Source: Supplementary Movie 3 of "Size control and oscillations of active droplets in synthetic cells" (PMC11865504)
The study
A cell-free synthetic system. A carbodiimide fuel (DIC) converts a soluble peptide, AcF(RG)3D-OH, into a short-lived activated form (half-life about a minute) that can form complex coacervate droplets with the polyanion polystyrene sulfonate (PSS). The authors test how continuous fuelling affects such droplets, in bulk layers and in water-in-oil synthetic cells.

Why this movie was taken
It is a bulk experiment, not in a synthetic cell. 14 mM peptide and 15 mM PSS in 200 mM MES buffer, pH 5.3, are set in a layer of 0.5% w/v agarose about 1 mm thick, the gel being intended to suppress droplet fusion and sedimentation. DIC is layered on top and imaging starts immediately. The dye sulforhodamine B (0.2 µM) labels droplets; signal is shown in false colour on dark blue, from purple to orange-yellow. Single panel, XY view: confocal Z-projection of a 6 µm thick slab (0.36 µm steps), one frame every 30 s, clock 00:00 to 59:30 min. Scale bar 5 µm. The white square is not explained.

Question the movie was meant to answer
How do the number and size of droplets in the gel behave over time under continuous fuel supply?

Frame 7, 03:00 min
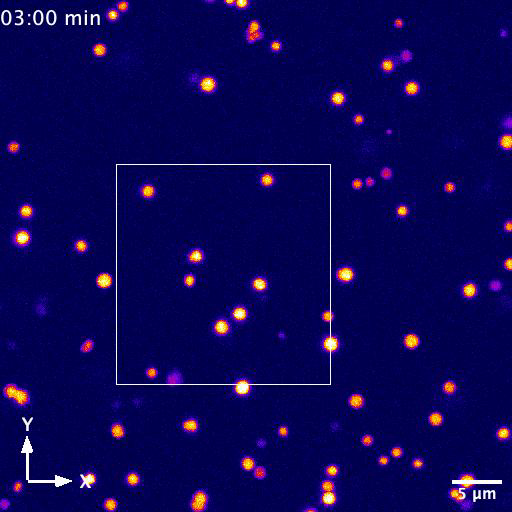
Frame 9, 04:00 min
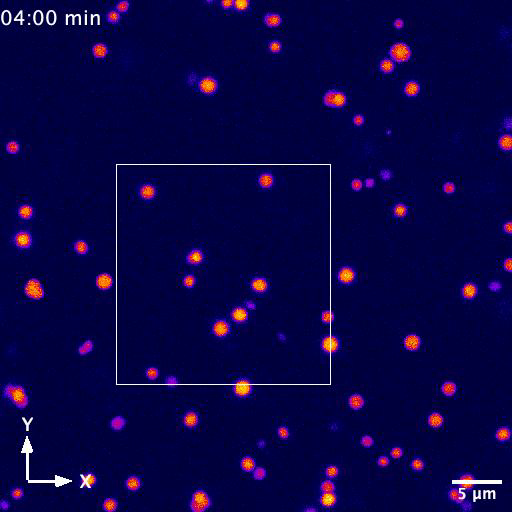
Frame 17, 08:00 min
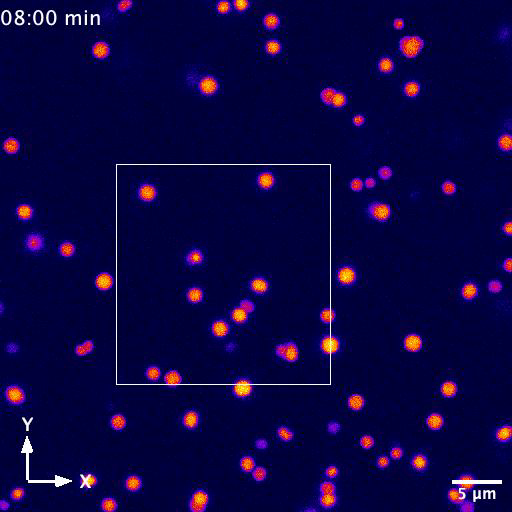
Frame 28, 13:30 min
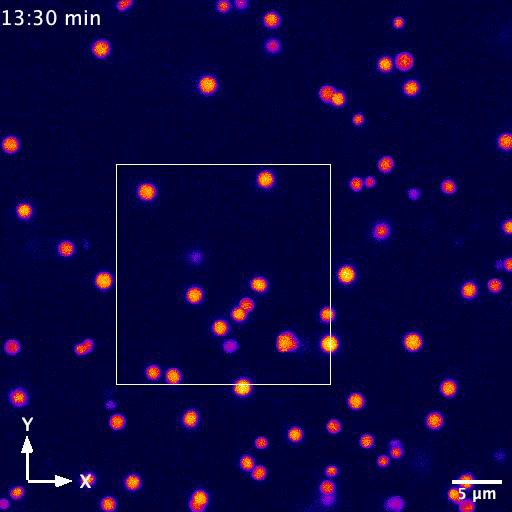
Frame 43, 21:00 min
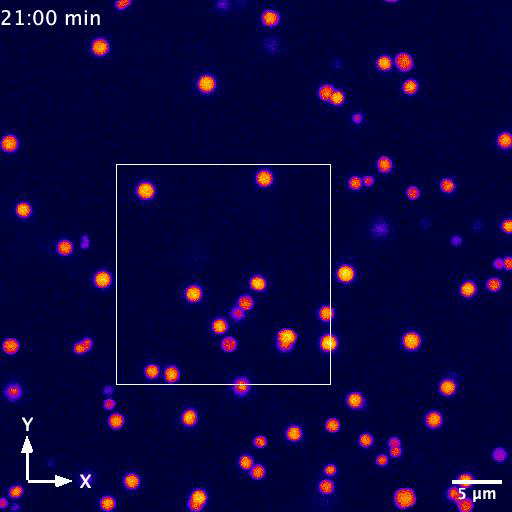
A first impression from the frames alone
Small droplets catch up and large ones later narrow slightly, the reverse of Ostwald ripening. Frames, as measured in the notes: relative spread of widths falls from about 17% at 03:00 to 12% at 13:30, while number stays roughly level. Bright anchored droplets then narrow by about 7%, the larger ones most. Established: passive ripening would broaden sizes and remove small droplets, whereas theory allows chemically active droplets to share a preferred size. Inference: turnover may set the size. Diffusion-limited growth alone also narrows a distribution, so the later narrowing of large droplets is the more telling part.

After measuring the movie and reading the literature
Fuelled droplets even out in size, as published
Droplets held in a gel and fed with fuel become more alike as they grow, then most shrink by about a tenth; the evening-out is the source paper's own main result, and this movie alone does not show that fuel turnover causes it.

The reader saw gel-held, fuelled droplets become more alike and later narrow slightly, the larger ones most, and asked whether chemical turnover sets a size. The evening-out is in the pixels and is the published claim of the source paper. The part the reader thought most telling, stronger late narrowing of large droplets, did not survive rechecking.

I recovered intensities from the false colour, fitted blurred discs and tracked droplets. In 22 tracks of stable brightness, 22 of 22 grew; relative spread fell from 0.196 to 0.147, near the reader's 17% to 12%. Absolute spread did not change detectably (1.00 to 0.94 px, p=0.58). Every droplet gained a similar radius, which lowers relative spread without any preferred size.

Late shrinkage is seen in most droplets: 22 of 22 in the first cohort, and 26 of 29 with blur left free, median 8.9%. An Otsu analysis like the paper's agrees (0.731 to 0.669 µm) but shows no late narrowing of the distribution. The size bias, significant at first (p=0.0017), vanished in the wider cohort (p=0.46; 0.84 on log radius), and above 5 px it reversed in relative terms. Loss looks roughly proportional. Droplets fading from the slab exaggerate it (20%), and shrinkage correlates with dimming across all tracks, so axial drift is not fully excluded. This is not reverse ripening.

Movie 4, starting from a wide range, is the better test: 5 of 5 droplets below 6.5 px grew slightly, 17 of 17 larger ones shrank, and spread fell from 0.32 to 0.11. An EDC burst also runs out there. Its last half hour is flat (12 of 22 shrank), so Movie 3's late loss did not repeat.

The mechanism is untested in these movies; no passive, withdrawal or 3D data were available. The paper gives convergence, level number and resistance to ripening, plotted in Fig. 3 and Supplementary Figs 6 and 10, with agarose, depth and passive controls. Two cautions: its passive control has about five droplets, and another coacervate shows no ripening even when passive. Fig. 4H predicts growth below about 0.75 µm, whereas droplets below that shrank here.

The only residue is an unplotted decline in one field, unrepeated and without an established cause. Verdict: already in the source paper, low interest.

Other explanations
A. Growth from staggered nucleation, no preferred size. For: relative spread falls while absolute spread is unchanged (22 tracks). Against: cannot make large droplets shrink as in Movie 4. About 60% sufficient for the first 13 min of Movie 3.
B. Reverse ripening proper (large feeds small). For: first cohort, p=0.0017. Against: the size bias fails in the wider free-blur cohort, and only 3 of 29 droplets did not shrink. About 7% as cause of the late narrowing.
C. Optical: axial drift, bleaching, blur. For: shrinkage tracks dimming in all tracks, rho 0.51; fading ones lose 20%. Against: stable-brightness droplets still lose 8.9% with free and unchanged blur, peak intensity rises (138 to 149), and Otsu agrees. About 20% as main cause.
D. Gel contraction or mesh cap. Against: displacement field under 1% strain; no size dependence on 0.5-1.5% agarose. Under 5%.
E. Passive Ostwald ripening dominating. Against: number level and spread not increasing. Under 5%.

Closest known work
Nearest: PMC11865504 (source, opened): same movie and same convergence claim; what is left as new is only the 30-60 min decline in one field. PMC8241490 (opened in passages): theory, driven reactions differing inside and outside give a stable radius; cites Zwicker, Hyman and Jülicher 2015 and Wurtz and Lee 2018; no experiment. PMC8217494 (opened in passages): ATP/K72 coacervates show no measurable Ostwald ripening, active or passive, so absence of ripening alone does not show activity; no common set radius in passages read. PMC10582082 (opened in passages): DIC-fuelled coacervates with PSS in microreactors; size-dependent shells, not an even-sized emulsion.

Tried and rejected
Withdrawn after rechecking: that all droplets shrink (now 26 of 29 and 37 of 41) and that larger ones lose proportionally more (fails). Parallel fitting gave no output, rerun serially. All-track averages include droplets apparently leaving the slab. Untracked per-frame CV is noisy (0.145-0.20 after 13 min). One linking jump removed; with it kept, 22 of 23 shrank and the variance test was p=0.25. Movie 2 intensities invalid because of a different palette. Searches in checks returned nothing relevant.

